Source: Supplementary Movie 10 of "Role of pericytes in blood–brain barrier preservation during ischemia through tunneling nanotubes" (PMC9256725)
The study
The authors co-culture human brain astrocytes with human brain pericytes or endothelial cells and use live and confocal microscopy to study contacts between the cells and the distribution of mitochondria, in normal conditions and after stress to the astrocytes.

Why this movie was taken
It belongs to the ischemia/reperfusion model. Primary human astrocytes had their plasma membrane stained with CellMask Orange (shown blue; with time the dye is internalised into vesicles) and were kept 24 h in 2% O2 without glucose or serum. They were then returned to complete medium with healthy, unstressed human pericytes, whose mitochondria had been stained beforehand with MitoTracker Deep Red (red; uptake depends on membrane potential). No cytoskeletal drug was added; companion movies use cytochalasin D. Live widefield time-lapse, single panel; the grey background looks like transmitted light. The co-culture lasted about 24 h; frame interval and scale are not given.

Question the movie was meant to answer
How do stressed astrocytes and healthy pericytes contact each other, and where are the pericyte-labelled mitochondria over time?

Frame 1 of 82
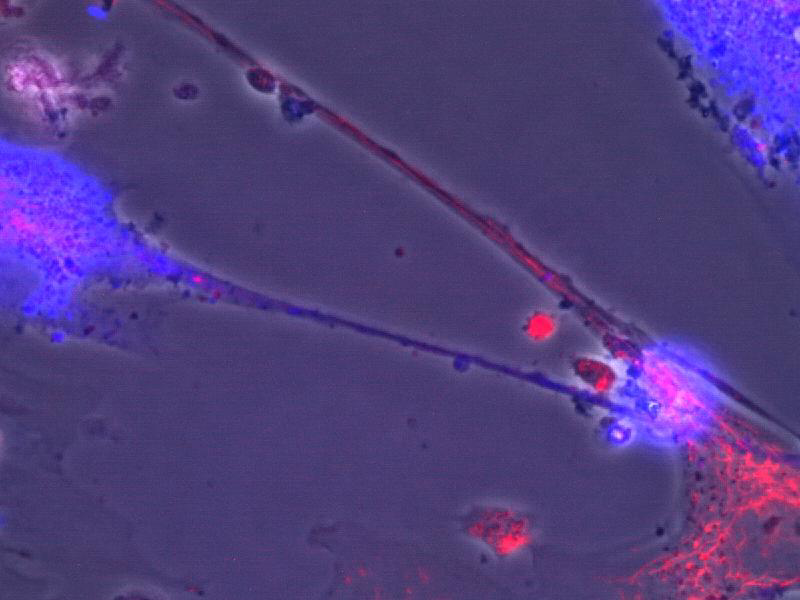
Astrocytes and pericytes are neighbours in the blood-brain barrier, where astrocyte endfeet and pericytes lie along the capillary wall and support the endothelium. Here, astrocytes starved of oxygen and glucose, which limits mitochondrial ATP production, are back in complete medium with healthy pericytes. The experiment asks whether the cells build physical bridges and whether pericyte mitochondria cross them. In other cell types, tunnelling nanotubes and thicker processes can carry mitochondria into stressed cells; human astrocytes do this with one another [PMC5719970].

The cells are already connected, but perhaps not directly. A CellMask-labelled astrocyte sends a long, taut process to a large, round, strongly CellMask-labelled body lying over the pericyte's edge. Its cell-like size, halo and granular interior suggest a second, rounded-up astrocyte, and a CellMask strand leaves its far side across the pericyte. The bridge may therefore join two astrocytes, one resting on the pericyte. The pericyte looks healthy: its MitoTracker forms a branched, filamentous network. A second long process, probably from a pericyte, carries MitoTracker to the same junction.

The astrocyte already holds MitoTracker signal, diffuse in its body and as a bright spot near the base of its process. These may be mitochondria received before filming, but leaked dye, engulfed fragments or bleed-through could look similar, and widefield cannot separate the overlapping cells. Labelled rounded bodies nearby are probably pericyte fragments, so debris uptake is a real alternative.

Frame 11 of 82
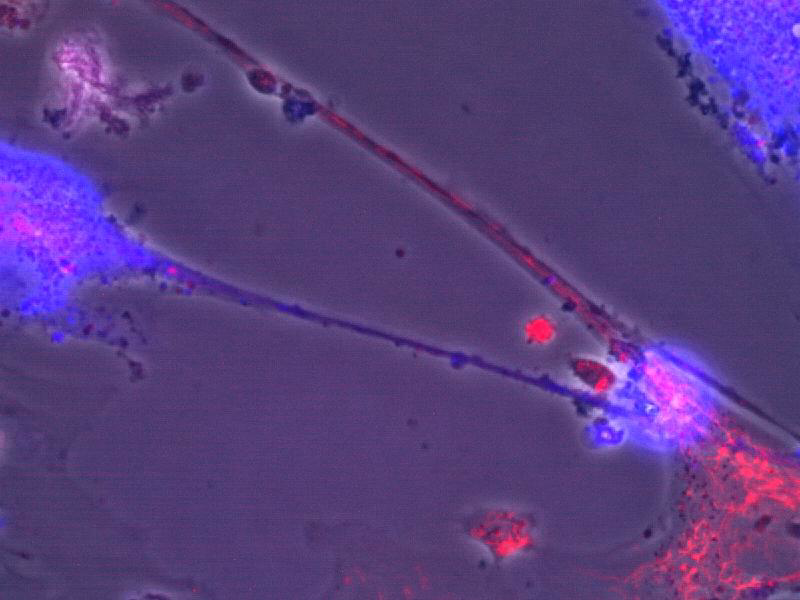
Both ends of the bridge are moving. The astrocyte draws back while staying attached, so its process is probably under tension and being stretched: the base shifts steadily toward the cell body, a bead farther along about half as far, and the small swelling near the far end barely moves. At the same time the pericyte advances toward the astrocyte, its curved margin and its granules shifting together about half as far as the astrocyte's base. The rounded CellMask body between them moves little, so the pericyte is sliding relative to it and is not simply a fixed anchor. Astrocyte retraction and pericyte migration, both probably actomyosin-driven, would explain this.

This affects how the MitoTracker spot at the base is read. It moves gradually toward the astrocyte body, as an imported mitochondrion would, but its fainter neighbours and the granules along the cell margin move almost equally. Most of the movement is therefore probably passive carriage with the shifting cytoplasm rather than motor-driven transport. Another spot stands out in the body only at the end, and could have changed focus.

No labelled particle visibly travels along the thin stretch of the process, so transfer remains undemonstrated. The pericyte's network stays bright and branched, consistent with maintained membrane potential.

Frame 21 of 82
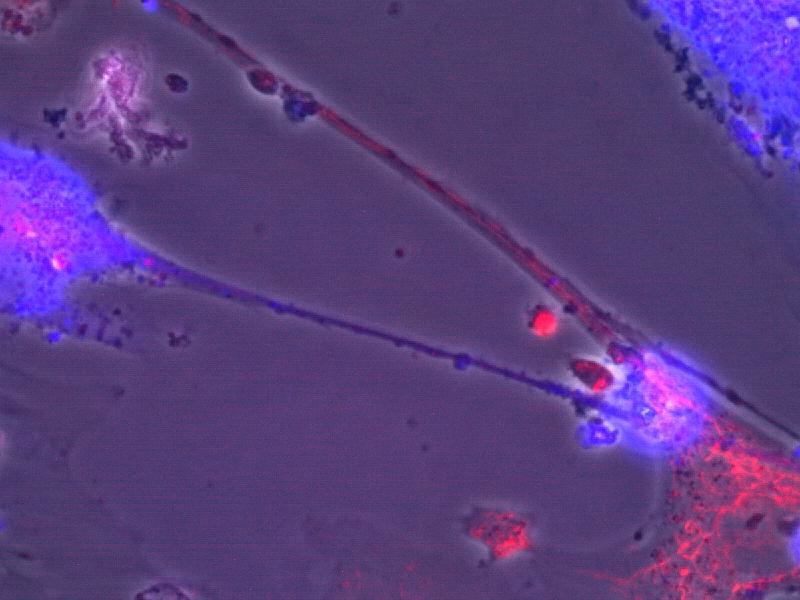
The astrocyte keeps stretching its process while holding the contact. The displacement is graded: the base and its MitoTracker spot shift most toward the cell body, a small bead farther along shifts less, and the distal swelling stays almost still or edges slightly the other way. This supports elongation under tension, with the base spot still being carried along with its neighbours. The pericyte continues its steady advance toward the astrocyte, again moving farther than the rounded CellMask body lying on its edge.

The new development is in the astrocyte body. The second MitoTracker spot brightens and enlarges early, then persists as a compact, partly crescent-shaped structure. Its persistence makes a brief focus fluctuation less likely, though a lasting change in depth remains possible. The shape could fit material enclosed in a phagosome or lysosome, or a swollen mitochondrion. It arises in place while the base spot stays separate, so this is not visible delivery through the process.

The pericyte retains its filamentous mitochondrial network, with no sign of wholesale fragmentation.

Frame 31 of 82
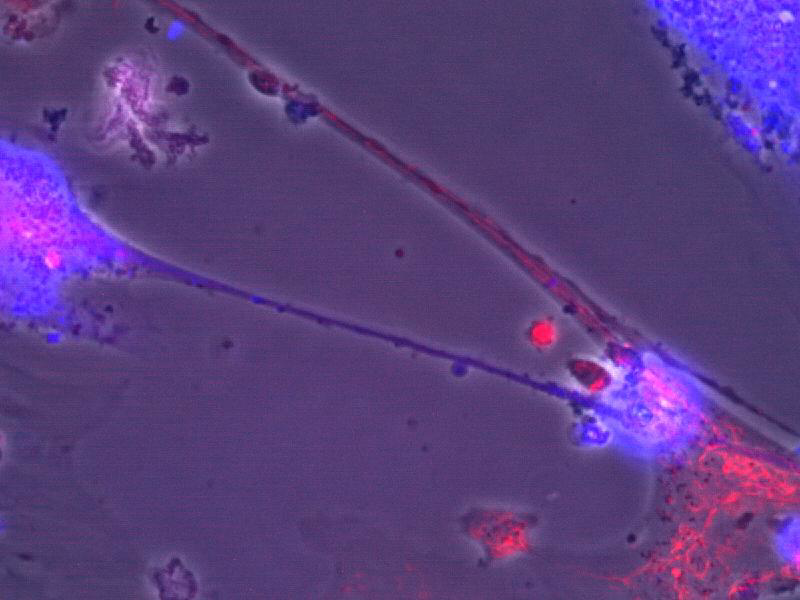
The astrocyte is still pulling its body away from a contact that holds. Its margin and the base of the process retreat steadily, a CellMask-rich bead farther along follows by a smaller amount, and the distal swelling hardly moves, while the pericyte goes on advancing from the other side. Late in the interval a smaller bead separates from the first and trails behind it. Such spacing could come from stretching of the membrane between them or from sliding along the process; neither bead carries a clear MitoTracker signal.

The base MitoTracker spot moves inward with the retracting neck, while the compact structure deeper in the body shifts little, so the two draw closer without merging. Diffuse MitoTracker signal in the body rises by about a third. The total over the visible cell rises too, although less of the cell is in view, so crowding alone does not account for it; label arriving from parts of the cell outside the field, a focus change, released dye or import all could.

The pericyte rearranges its mitochondria locally, but the filaments near the junction do not gain signal. No labelled particle travels along the astrocyte process. The round labelled body beside the junction only wanders locally, like loosely tethered debris.

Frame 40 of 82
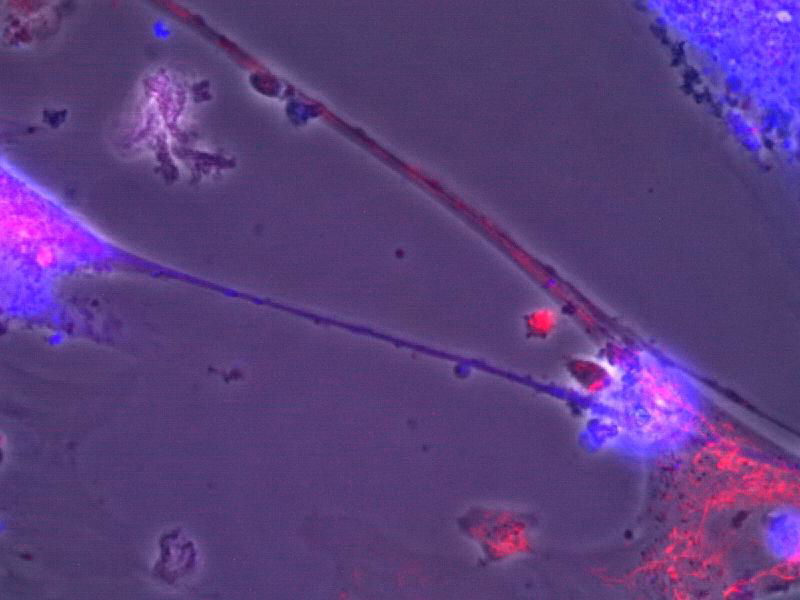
The astrocyte is reshaping its body as it pulls against the contact. Its rounded shoulder recedes and straightens into an oblique edge that funnels into the process. This shape suggests tension through the cell cortex and process, probably from actomyosin contraction or migration. The two CellMask beads now travel toward the body at least as far as the neck does, while the distal swelling barely moves. The stretch is therefore concentrated between the beads and the swelling, or the beads are sliding along the process.

Diffuse MitoTracker signal in the astrocyte becomes brighter and reaches toward the neck. The base spot loses its distinct outline within it, while the compact structure persists separately. The mean rises by nearly a third as the visible cell shrinks by about a fifth, leaving the visible total unchanged. Existing label crowding into a narrowing, probably thicker cell is enough to explain that, without excluding a small import. No labelled particle is seen crossing the process.

The pericyte keeps advancing with a filamentous network that is slowly dimming; cell-free labelled debris dims with it, so fading of the dye is sufficient and no export need be inferred. Beside the junction, an oval MitoTracker-labelled body is starting to show CellMask on its inner side.

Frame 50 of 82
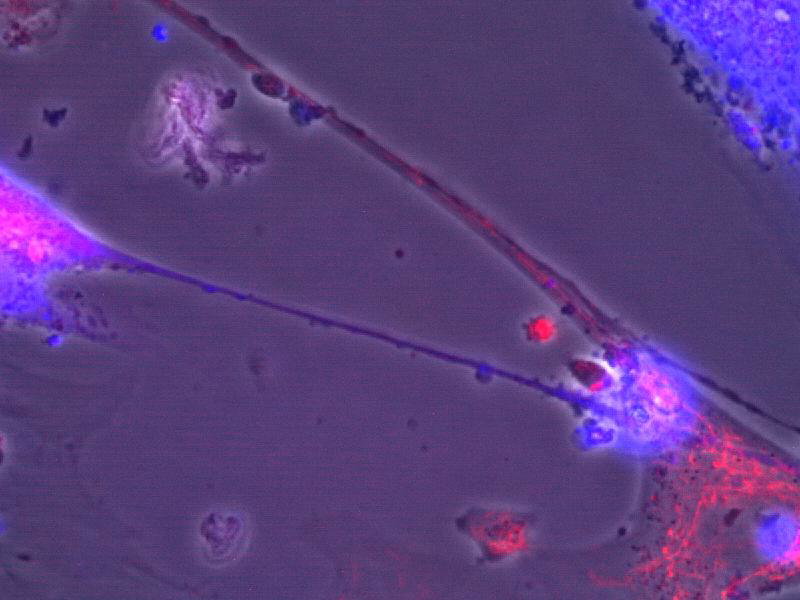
The astrocyte's process no longer behaves like a simple elastic strand pulled from one end. The beads near the astrocyte keep moving toward its body, now about twice as far as the neck itself, while the distal CellMask-bearing swelling, almost stationary until now, moves steadily toward the pericyte, widening the gap between them by roughly a fifth. The junction holds its place, so the distal segment is shortening. Stretch against a fixed anchor would not do this; probably that segment is contracting, or the beads and swelling are sliding along the process by membrane flow or motor transport. The swelling carries no clear MitoTracker signal and moves opposite to a pericyte-to-astrocyte delivery.

The astrocyte's diffuse MitoTracker signal intensifies modestly and extends farther into the neck, while the compact structure shifts inward and stands out less. The visible total does not rise as the body narrows, so redistribution of existing label is enough to explain this.

The pericyte retains its filamentous network and slides a little farther past the rounded CellMask body toward the astrocyte. No mitochondrion visibly crosses the process.

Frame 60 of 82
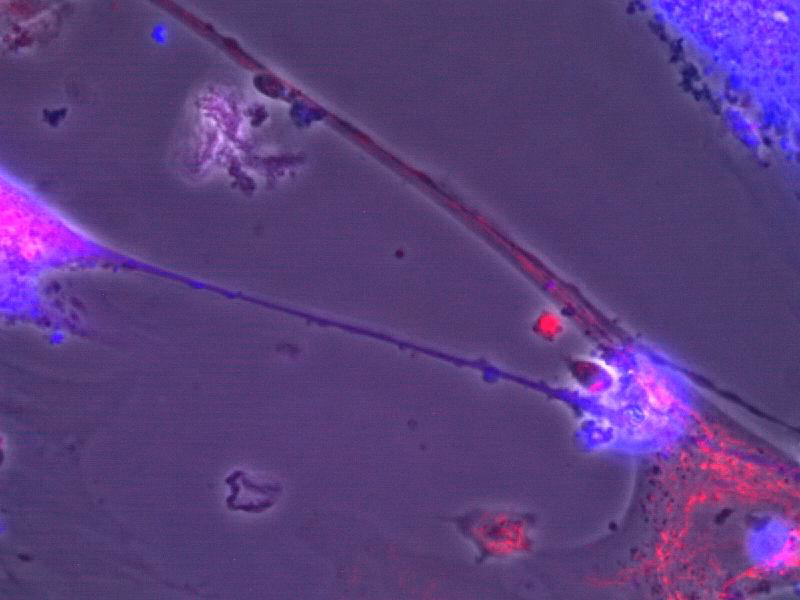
The astrocyte is still withdrawing, and its lower flank now shows it most clearly. The notch beneath the neck deepens as the lower lobe pulls in, and the granules beyond that edge move inward faster than the edge itself, so the gap closes. They are therefore being gathered by the cell, probably on a thin, barely visible lamella that is folding back. This favours whole-body retraction over a pull confined to the process.

The process keeps deforming unevenly. Two proximal CellMask beads move together toward the body with little change in spacing, whereas the distal swelling creeps a little farther toward the pericyte and the junction holds. Lengthening is therefore concentrated between these beads and the swelling, or the beads are sliding along the process; tracking beads alone cannot separate the two.

MitoTracker signal remains strong and diffuse across the visible astrocyte body, and the compact structure blends further into it. The pericyte keeps advancing, shifts its filaments locally and keeps a branched network. The oval MitoTracker-labelled body beside the junction now overlaps CellMask over much of its inner half, without having moved itself: labelled membrane is spreading over, under or around it. No labelled particle is seen crossing the process.

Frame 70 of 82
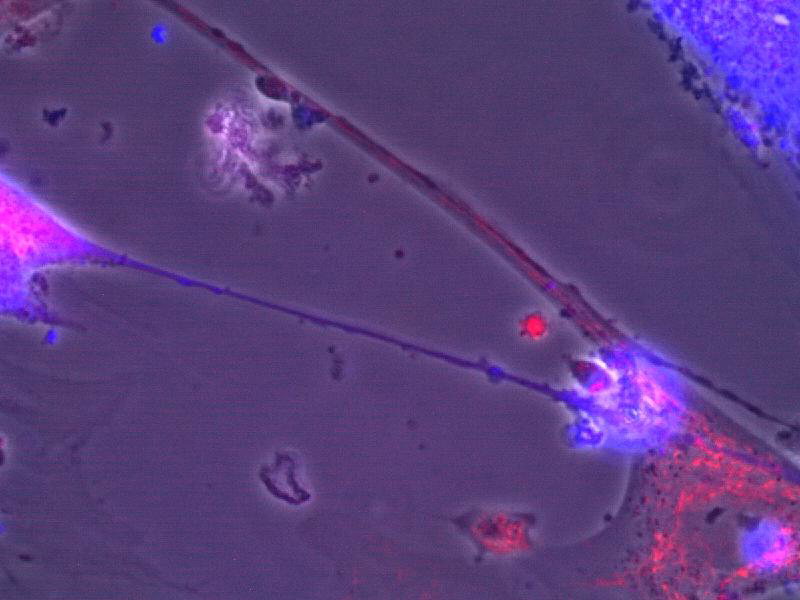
The astrocyte is still remodelling its lower flank while the contact holds. Granules that lay spread beyond the lower lobe are drawn in and bunched against its margin, and the lobe now tapers into a thin spike, probably a retraction fibre still stuck to the substrate.

The proximal CellMask beads move toward the body as a pair and the distal swelling slightly toward the pericyte, continuing the uneven deformation. At the junction, the rounded CellMask body and its bleb creep toward the astrocyte, and the pericyte beneath advances a similar distance; the attachment is deformable rather than a rigid anchor. The oval MitoTracker-labelled body there now overlaps CellMask across most of its area. Its place is unchanged, so membrane has spread over or around it; engulfment is possible, but widefield cannot show enclosure.

Diffuse MitoTracker still fills the astrocyte body and upper neck, with little further spread. The pericyte's network has become dimmer and less sharply filamentous. Cell-free labelled debris has faded too, so dye loss or bleaching is a likely contributor, with mitochondrial remodelling possible. No labelled particle visibly crosses the process, so the astrocyte's signal remains of uncertain origin.

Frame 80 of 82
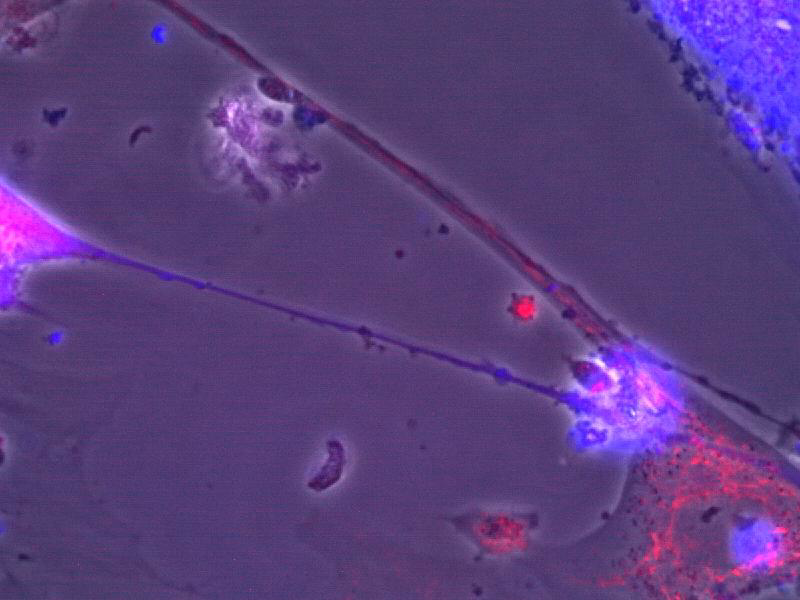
The astrocyte is completing the clearance of its lower flank while the contact holds. The granular body in the notch is taken into the cell margin early in the interval. The margin then smooths into a concave, granule-lined arc, and the spike on the lower lobe draws inward, consistent with cortical tension between remaining adhesions. The proximal CellMask beads move toward the body as a pair with their spacing almost unchanged, while the distal swelling edges toward the pericyte. The process is therefore still lengthening mainly between them, or the beads are sliding.

A small unlabelled particle drifts up from below, touches the middle of the process, comes away and returns, ending against it. The new bump there is thus probably loosely held debris, not transported cargo.

MitoTracker remains strong and diffuse in the astrocyte without a clear further increase, and the pericyte keeps a dimmed network in place. With no labelled mitochondrion seen crossing, the movie shows a durable, mechanically active bridge, ending on a rounded CellMask-labelled body on the pericyte, but does not by itself demonstrate transfer.

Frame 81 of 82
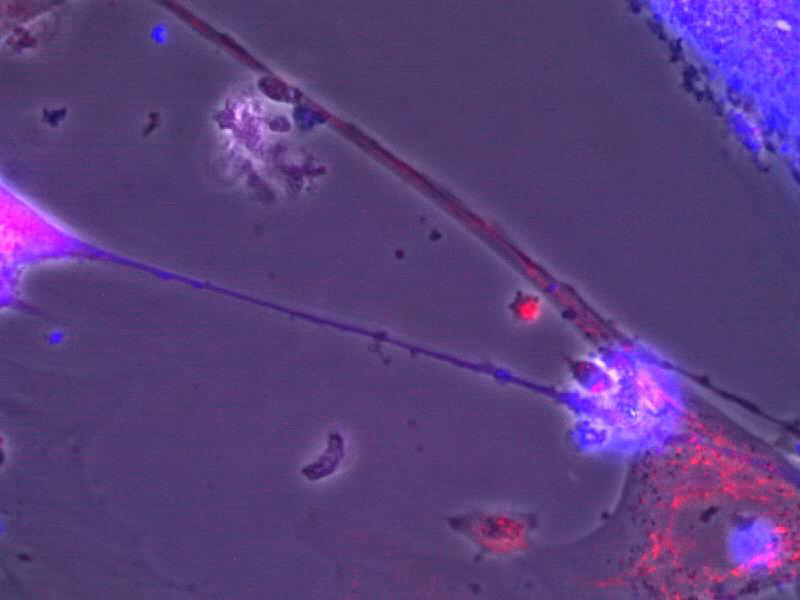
The astrocyte-pericyte bridge is essentially unchanged over this single frame step: the astrocyte's margin, the CellMask beads, the distal swelling and the junction all hold their places. The retraction seen earlier is therefore slow, showing only over many frames.

The exception is the unlabelled particle on the middle of the process, which shifts a short way toward the pericyte and reorients its trailing strand. The membrane beads do not move with it, and free debris nearby turns and drifts over the same step, so it is probably rolling or pivoting on the surface rather than being carried as cargo.

The pericyte's mitochondria rearrange slightly within a persistent network, and the astrocyte's diffuse MitoTracker signal does not clearly change. No labelled mitochondrion is seen crossing, so transfer remains unresolved.

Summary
Astrocytes and pericytes make physical contacts through long processes, and such bridges can in principle carry membrane or organelles. Here the bridge already exists in frame 1. The stressed astrocyte is joined by a thin process to a large, round CellMask-labelled body on the edge of a healthy pericyte, probably a second, rounded astrocyte. From frames 1 to 81 the astrocyte retracts, its lower flank clears and the process lengthens by roughly a fifth without breaking, probably under actomyosin tension. The pericyte meanwhile advances steadily toward the astrocyte, sliding past the rounded body.

MitoTracker in the astrocyte is already present in frame 1, forms a compact structure by frame 21, and roughly doubles or more in mean brightness by frame 50, staying strong to the end. The visible total rises only between about frames 11 and 31; from 31 to 50 it is flat while the visible cell shrinks, as crowding of existing label would give. The pericyte's network dims gradually by about 40%. Cell-free labelled debris fades similarly, so dye fading is sufficient to explain it. Real times are unknown because the frame interval is not given.

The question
The movie answers this partly. One continuous astrocyte process reaches the junction throughout and survives considerable stretching. Whether it contacts the pericyte itself, or a rounded astrocyte lying on it, cannot be settled in widefield.

Mitochondrial location is less clear. Most filamentous signal stays in the pericyte, while diffuse signal builds in the astrocyte. The neighbouring CellMask-bright astrocyte stays low in MitoTracker, which argues against simple bleed-through or uniform dye uptake, though its contacts lie partly out of view.

The early rise fits transfer, but no labelled mitochondrion is seen crossing; a crossing faster than the frame interval would be missed. In a companion confocal movie taken about every 8 s, separate rod-like mitochondria are plain inside a thin bridge; here the signal is mostly diffuse. Leaked dye is a serious alternative: in astrocyte-neuron co-culture, MitoTracker dyes including Deep Red passed between cells without mitochondria [PMC13030966]. Debris uptake, label entering from outside the field, or transfer elsewhere also remain possible.

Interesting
1. The pericyte advances more than twice as far as the rounded body to which the process attaches (frames 1–81). A cell pulled only through the bridge should not outrun its attachment, so active migration is more likely. Laser-cutting the process and traction-force imaging would test this.

2. An oval MitoTracker-labelled body beside the junction gains CellMask overlap, slightly by frame 31, strongly from 40 to 70, then levelling off, while staying in place. This may be engulfment, offering a debris route for mitochondrial signal, or membrane spreading over it. Confidence is high for the overlap, low for enclosure. Confocal stacks, lysosomal markers and blocked phagocytosis would test it.

3. A round CellMask-positive body comes into view near the pericyte nucleus (edge at frame 21, clear by 40) and moves with the cell, with MitoTracker-bright filaments at its border later. It could be astrocyte membrane taken up by the pericyte, suggesting exchange in the other direction, or a fragment on top or transferred dye. Confidence is moderate that it travels with the pericyte, low that it is inside. A genetically encoded astrocyte membrane tag with 3D imaging would test this.

